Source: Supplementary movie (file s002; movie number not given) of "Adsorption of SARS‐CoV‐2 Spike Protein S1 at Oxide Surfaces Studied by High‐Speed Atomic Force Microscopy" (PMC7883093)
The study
The authors use high-speed atomic force microscopy (HS-AFM) in liquid to image purified recombinant SARS-CoV-2 spike subunit S1 on single-crystal Al2O3(0001) and TiO2(100), models of the native oxides on Al- and Ti-based objects, in three electrolytes. No cells or whole virions are present.

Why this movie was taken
It is the Al2O3(0001) run in the electrolyte roughly mimicking saliva: 5 µg/ml S1 in 10 mM Tris, 15 mM NaCl and 30 mM KCl. The printed label says pH 7.5; the paper gives pH 7.0 for this mixture. Single panel, 1 × 1 µm scan, no fluorescent marker: colour shows surface height, brighter being higher. The 0 s image is the substrate before protein; per the methods, scanning with protein began 120 s after injection. Each scan takes 51.2 s; the printed clock runs from 0 to 6553 s. Scale bar 200 nm.

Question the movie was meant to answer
Does S1 attach to this surface in this electrolyte, and how does surface coverage behave over time?

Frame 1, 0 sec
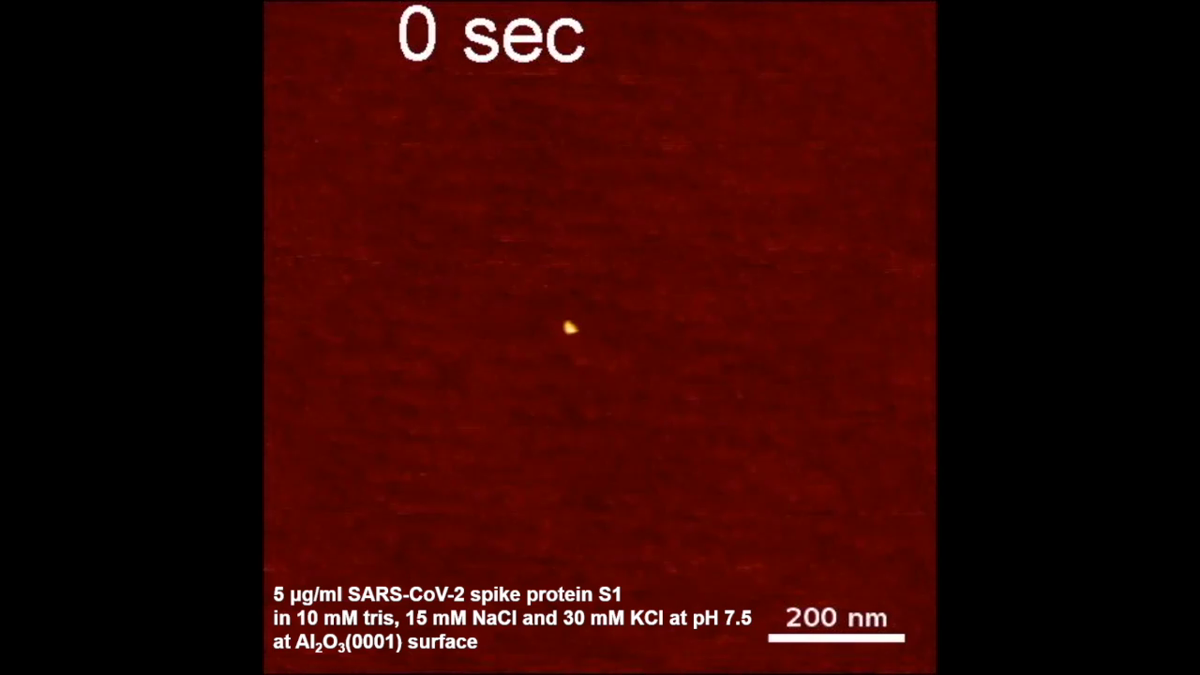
The protein under study is S1, the receptor-binding half of the SARS-CoV-2 spike. On a virion, three S1 subunits sit on the membrane-anchored S2 stalk, and their receptor-binding domains engage ACE2 on host cells. Here S1 is purified and soluble, so any attachment reflects the protein's own contact with the oxide, without S2, membrane or receptor. S1 is a glycosylated, multidomain protein with charged and polar patches, and the hydroxylated alumina surface gains or loses protons with pH. Proteins generally adsorb to such oxides through electrostatic attraction, hydrogen bonding and van der Waals contact. At roughly 45 mM added salt, charge interactions are screened beyond about 1.5 nm but not abolished. Coverage over time will reflect delivery from solution, sticking, desorption and any rearrangement or clustering on the surface.

At this point the alumina has not yet met protein, and it is essentially bare: the height map is flat and nearly featureless, with only faint streaks along the scan lines. One tall particle, about 20 nm across, already sits near the centre. Because it predates injection it cannot be counted as adsorbed S1, and is probably a contaminant or surface defect. S1 coverage therefore starts at zero, which makes later particles readable as new arrivals.

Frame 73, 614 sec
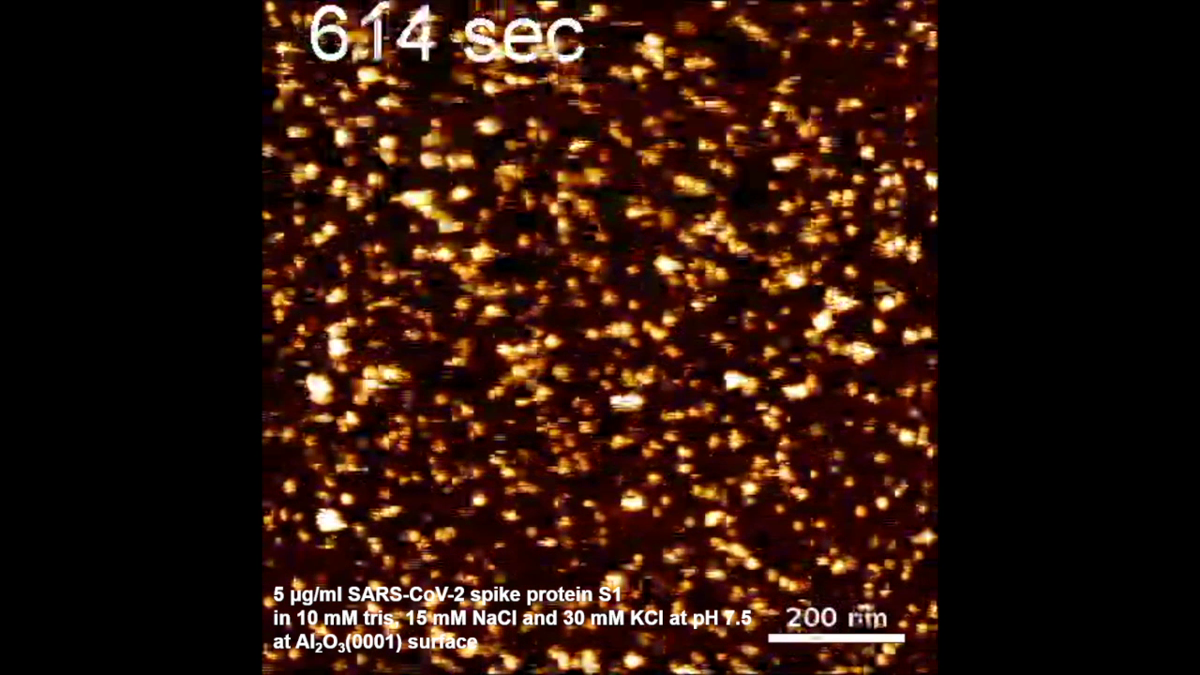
S1 attaches readily to alumina in this saliva-like electrolyte, and the surface goes from bare to densely dotted with protein. Roughly 480 particles per square micrometre are already there in the first scan after injection, at 51 s on the clock, so the fastest arrivals fall before imaging resumed. Density climbs to about 600 by 153 s and then only creeps up, to 600–660 by 563–614 s, which fits continued but slower delivery from solution onto free oxide.

Most features are about 10–25 nm across, probably single S1 molecules or small groups widened by the tip. Wider, taller ones are probably aggregates, formed either in solution or where neighbours land close together. The two tallest clusters seen at 51 s persist to 614 s while the field drifts by about 400 nm, so at least some protein is held firmly; detachment of individual molecules cannot be judged from these frames. Particles turn broad partway through the 256 s scan and are compact again at 307 s, so a temporary tip change, not clustering, explains that swelling. Charge attraction and hydrogen bonding are plausible causes, but the images cannot separate them. Bare oxide still lies between particles, so the layer is not complete.

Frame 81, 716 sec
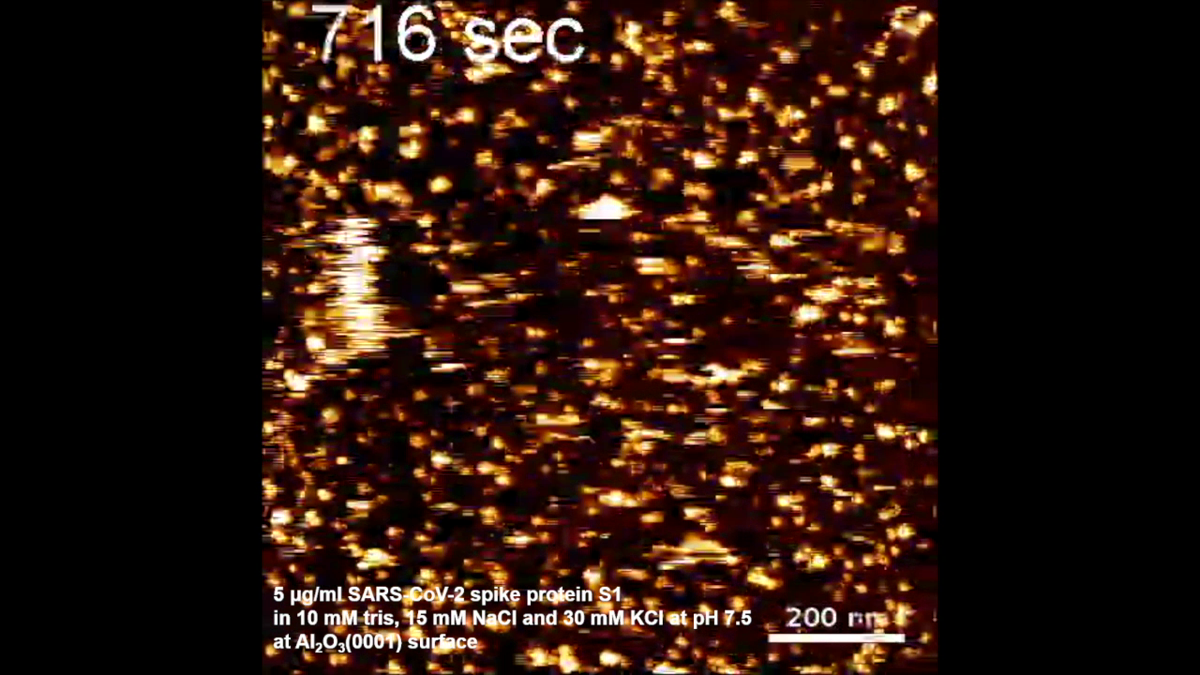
Not all the material at this surface is held firmly: a large aggregate is moving within the 716 s scan, while most of the S1 layer stays in place. From 614 to 665 s many of the same particles and clusters persist, with no clear jump in coverage. At 716 s a ragged, tall column about 200 nm long ends abruptly, and at that same line level, roughly 370 nm away, a tall object with a flat lower edge begins. The stage drift that sets in during this scan is larger in the up-scan part of the field, which means the lines were recorded upward. So the tip probably met one loosely bound aggregate, pushed it along from line to line to make the column, then carried it sideways until it came to rest as the flat-edged object. Two separate objects remain possible.

The aggregate may be clustered S1 from solution, but height alone cannot identify it. Smaller particles in the same band are smeared along the scan lines, so its apparent sparseness may reflect disturbed imaging rather than desorption. Above and below it, dense S1 particles remain distinct, arguing against widespread detachment.

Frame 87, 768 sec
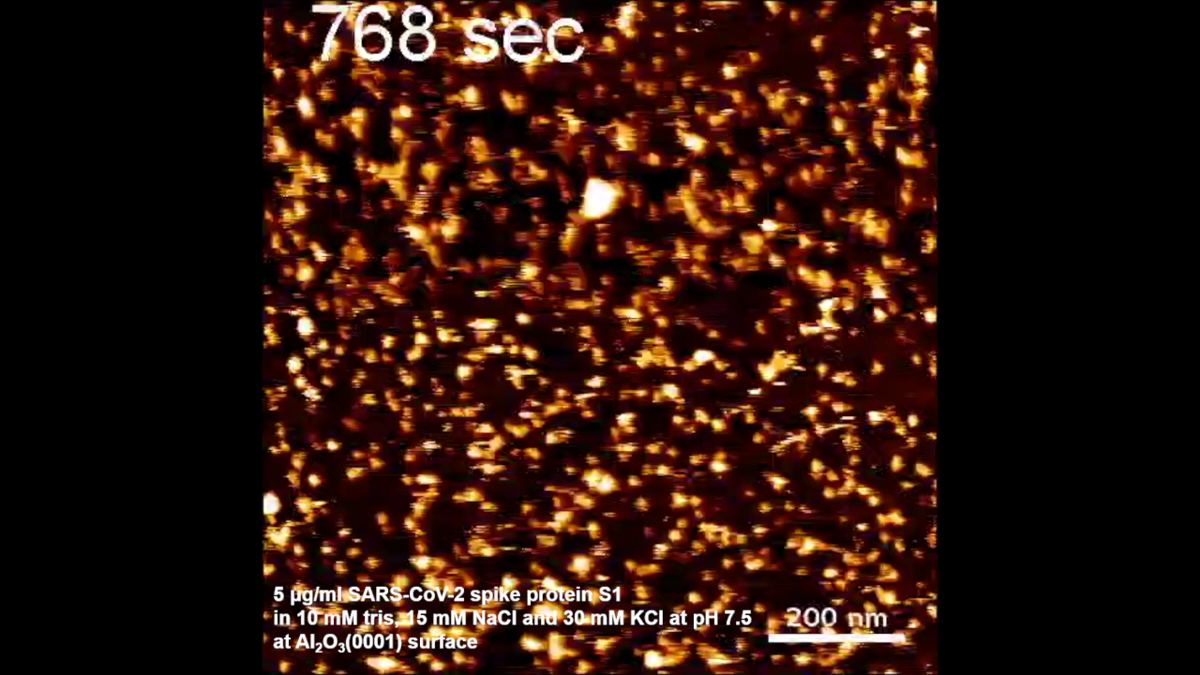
The S1 layer comes through the disturbance largely intact. Distinct particles now fill the band that looked sparse and smeared, which supports disturbed imaging rather than mass desorption as the explanation, although some S1 may have arrived in the 51 s between scans. Bare oxide still separates many particles.

The ragged column is gone, while a compact, tall aggregate about 50 nm wide sits where the flat-edged object was, once the layer's drift is allowed for. That fits one mobile aggregate which the tip pushed and which then came to rest there. Its present stability suggests firmer attachment, but one scan cannot establish that.

The upper part of the layer shows broad, elongated features that give way to compact particles at about one scan-line level. Material on the tip probably altered its shape partway through the scan, so these features do not demonstrate S1 clustering or higher coverage.

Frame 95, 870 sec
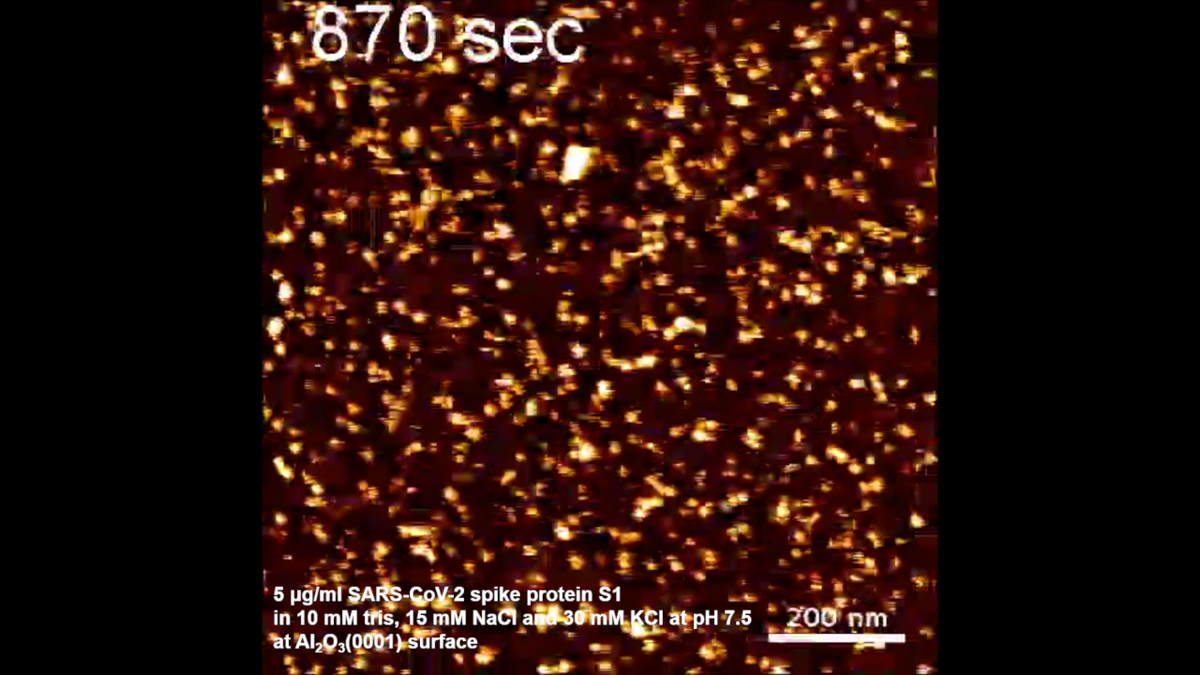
The S1 layer holds its density over these two scans, with no clear gain or loss. Adsorption has probably slowed since the first minutes, or arrivals roughly balance departures; these frames cannot tell a filled set of favourable sites from exchange with solution. Bare oxide remains between particles, so S1 is not running out of physical space.

The broad shapes in the upper part of the layer have mostly resolved into compact particles, supporting a temporary tip change rather than S1 spreading or dispersing. One curved group beside the tall aggregate survives as a short chain, so some local clustering there is probably real.

The tall aggregate stays in place relative to that chain and another bright cluster, all shifting together by roughly 50–70 nm. That is stage drift, and it strengthens the case that the aggregate is now firmly held. New elongated features near the centre have blocky edges suggestive of video compression, so I would not count them as fresh S1 clusters.

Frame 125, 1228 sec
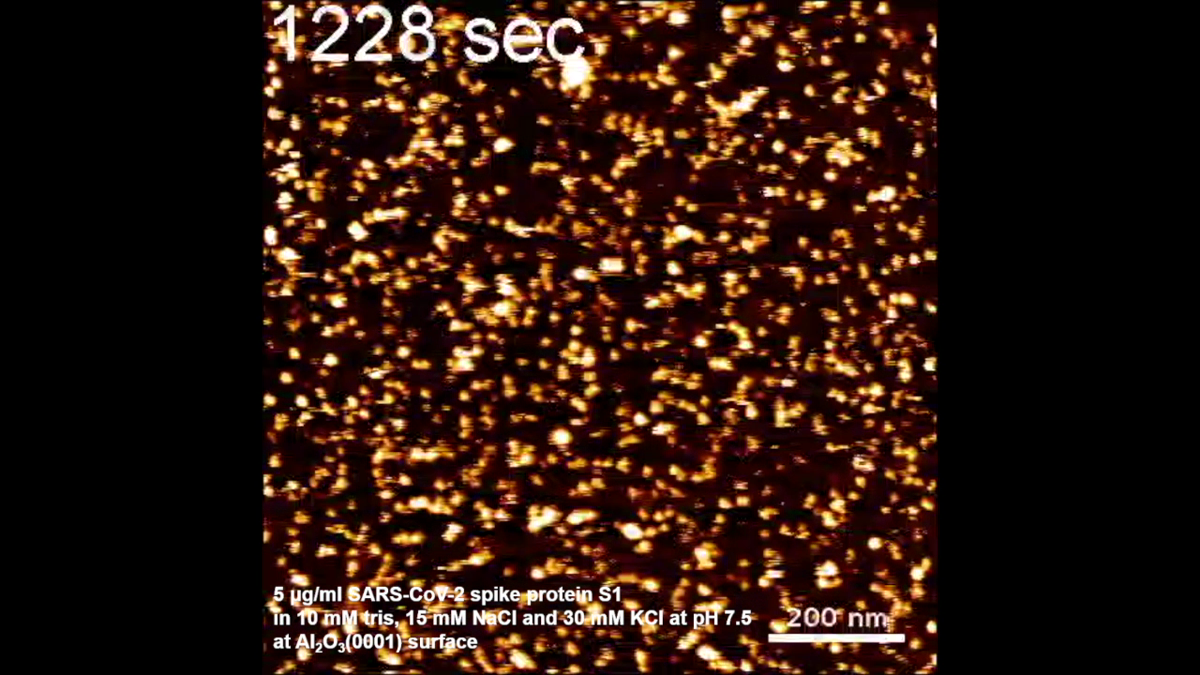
S1 is still accumulating on the alumina, and clearly so. Particle density rises from about 640 per square micrometre at 870 s to 770–780 by 973–1024 s and stays mostly in the 690–780 range to 1178 s, a gain of roughly a fifth; the sharper 1228 s scan reads higher still, near 890, and probably exaggerates the gain. The near-steady state I described at 870 s was therefore a pause or a slow stretch, not a finished layer. Diffusive resupply or a shrinking set of favourable sites could each slow the arrivals, and bare oxide still remains.

Relative to the tall aggregate, a small group down-scan and to one side becomes a taller, elongated cluster and keeps its place. Newly arriving S1 probably lodged on or beside protein already there, although tip changes could account for some of the shape. The aggregate and a bright cluster below it keep their spacing while drifting together about 135 nm, so both remain firmly held. One elongated group near the centre also survives, so I was too quick to dismiss all such features as compression.

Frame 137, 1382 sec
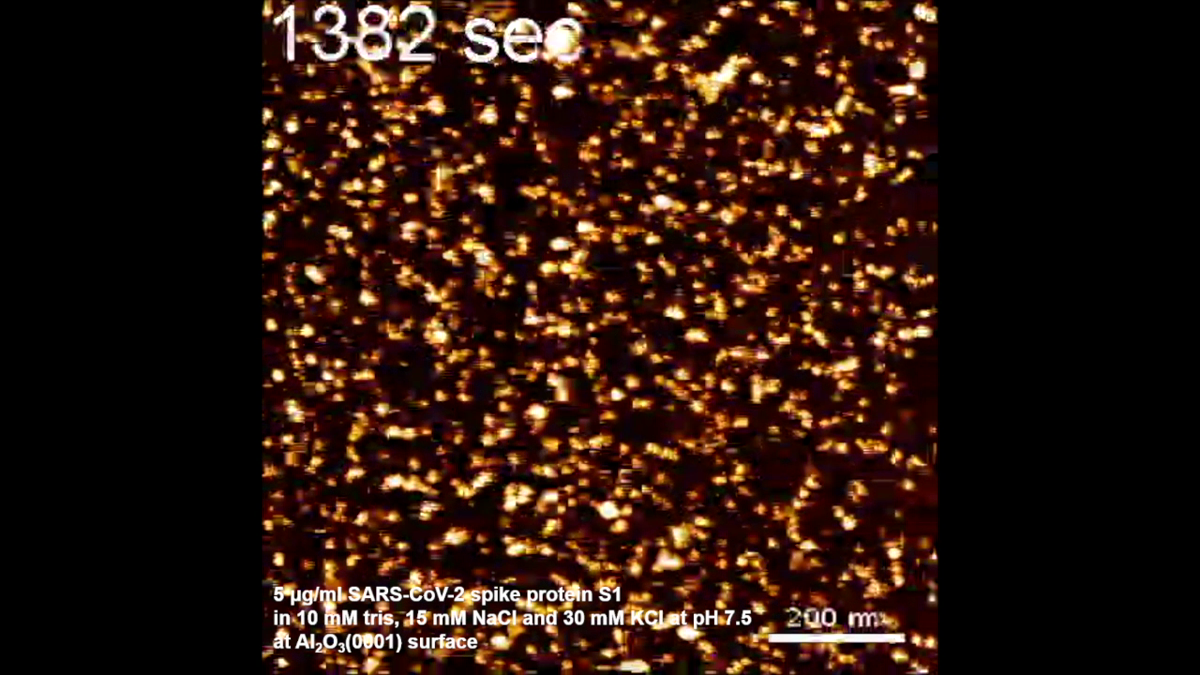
The S1 layer is close to steady over these 154 s: particles stay densely packed with bare oxide between them, and any net gain is smaller than the scan-to-scan variation. Particles look finer at 1280 s and fuller again by 1331 s, too fast and reversible a change to read as mass desorption and readsorption; a change in tip or feedback is more likely. Part of the gain I reported at 1228 s may therefore have been apparent.

Locally, the layer is still rearranging or taking up protein. The elongated cluster beside the tall aggregate gains a side arm by 1331 s and remains branched at 1382 s, so S1 has probably lodged against protein already there, perhaps through protein–protein contact. Another large group, near mid-field, becomes slimmer and lower, which could mean partial loss, compaction or a tip effect. The tall aggregate and several bright clusters persist, drifting together by about 50 nm, so these larger deposits remain firmly held. A steady count alone cannot show whether individual S1 molecules exchange with solution.

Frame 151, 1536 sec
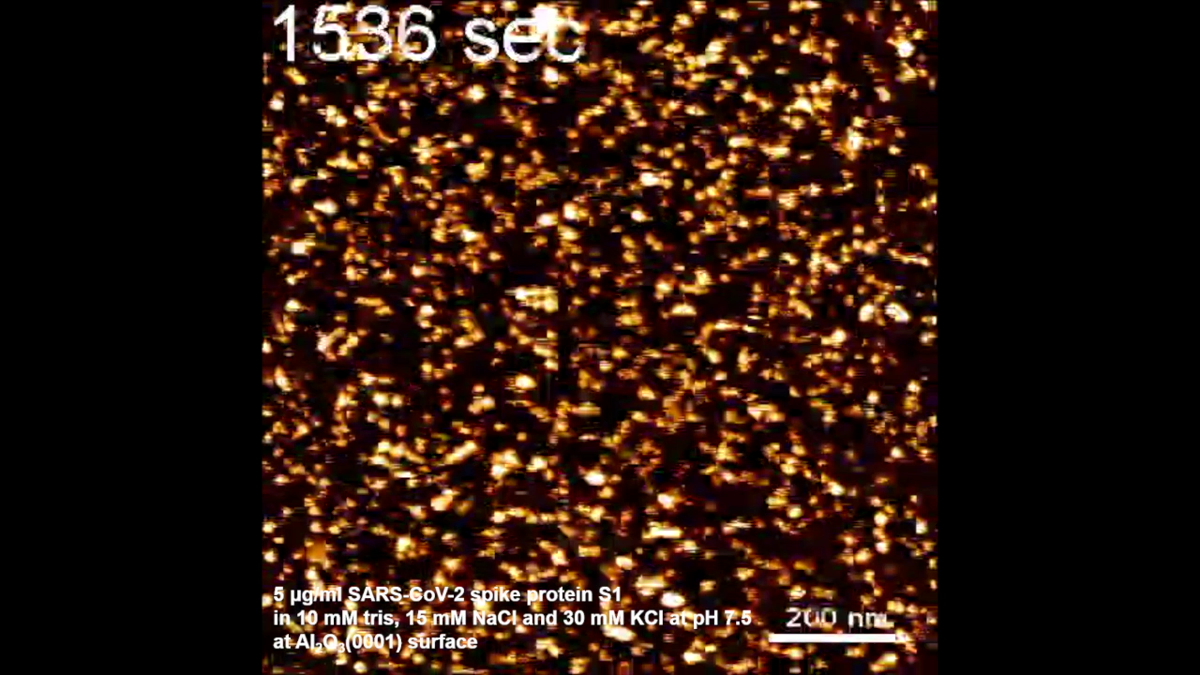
The S1 layer keeps filling slowly over these 154 s. Single scans are too uneven to show it, because sharpness rises and falls in a regular four-scan cycle that protein would not follow, but averaged over the cycle the density is about 6% higher than in the four scans up to 1331 s. The tall aggregate and several bright particles down-scan keep their arrangement while drifting together by about 50 nm, so they remain firmly held.

Locally, the larger deposits are less fixed. The branched cluster beside the tall aggregate is still elongated at 1433 s, then shrinks to a compact spot by 1536 s. Its arms were probably weakly held S1 that detached or was displaced, or were partly a tip effect, so my earlier reading of protein building up there is weakened. Near mid-field, a loose group thickens into a wider, taller cluster over successive scans, probably through local S1 capture or rearrangement. Bare oxide persists between particles.

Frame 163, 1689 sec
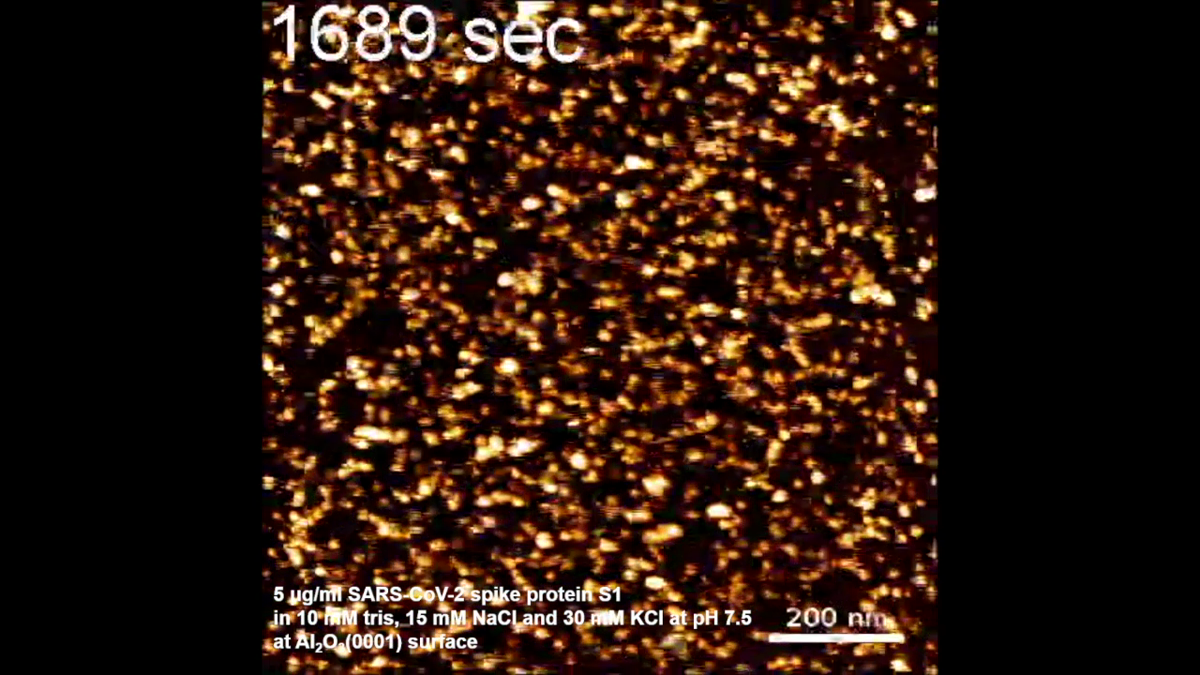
S1 is still settling on the alumina. Averaged over four scans, particle density is again about 7% higher than over the preceding interval, near 920 per square micrometre, so the steady rise since 870 s continues even though no single pair of scans shows it clearly. Bare oxide still separates many particles.

Local changes go both ways, suggesting some turnover or rearrangement within the filling layer. Beside a bright, firmly held cluster below mid-field, a low neighbour becomes taller at 1638 s and stays so at 1689 s, probably by capturing S1. Nearby, an elongated group fades across the scans and is barely visible by the end, consistent with loss or displacement of weakly held protein, possibly by the tip. The thickened mid-field group now resolves into a tall, compact particle with lower material beside it, so its earlier width partly reflected several adjacent deposits rather than one growing cluster.

Several bright clusters keep their arrangement while drifting together by about 30 nm, so their attachment remains firm.

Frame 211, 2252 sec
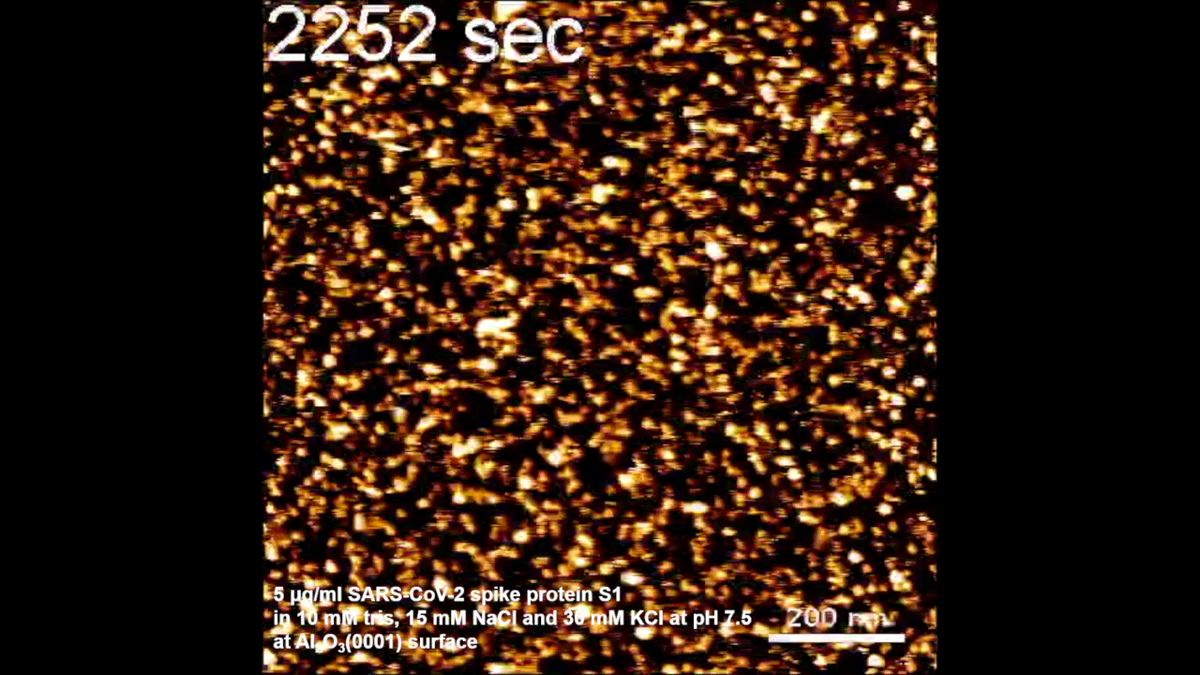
S1 filling of the alumina tails off over these 563 s, while individual deposits still come and go. Averaged over four scans, particle density rises only about 10%, from roughly 920 to just over 1000 per square micrometre, and most of that is gained by about 2050 s. Bare oxide patches persist even at 2252 s, so net adsorption is now slow although the surface is not covered.

Below mid-field, two neighbouring deposits stay paired through 1843 s, then one is essentially gone by 1945 s while its partner remains; it probably desorbed or was dislodged by the tip. Nearer mid-field, a tall cluster appears within one scan, between 1945 and 1996 s, where only low material lay before, and it persists and is about 50–60 nm wide by 2252 s. Arrival in one step, already tall, fits capture of an aggregate from solution or one pushed in by the tip better than gradual growth; tip broadening may add width.

Another cluster changes outline yet keeps its place relative to a bright neighbour as both drift roughly 30 nm. Its anchorage therefore seems firm, while its outer material may be more mobile.

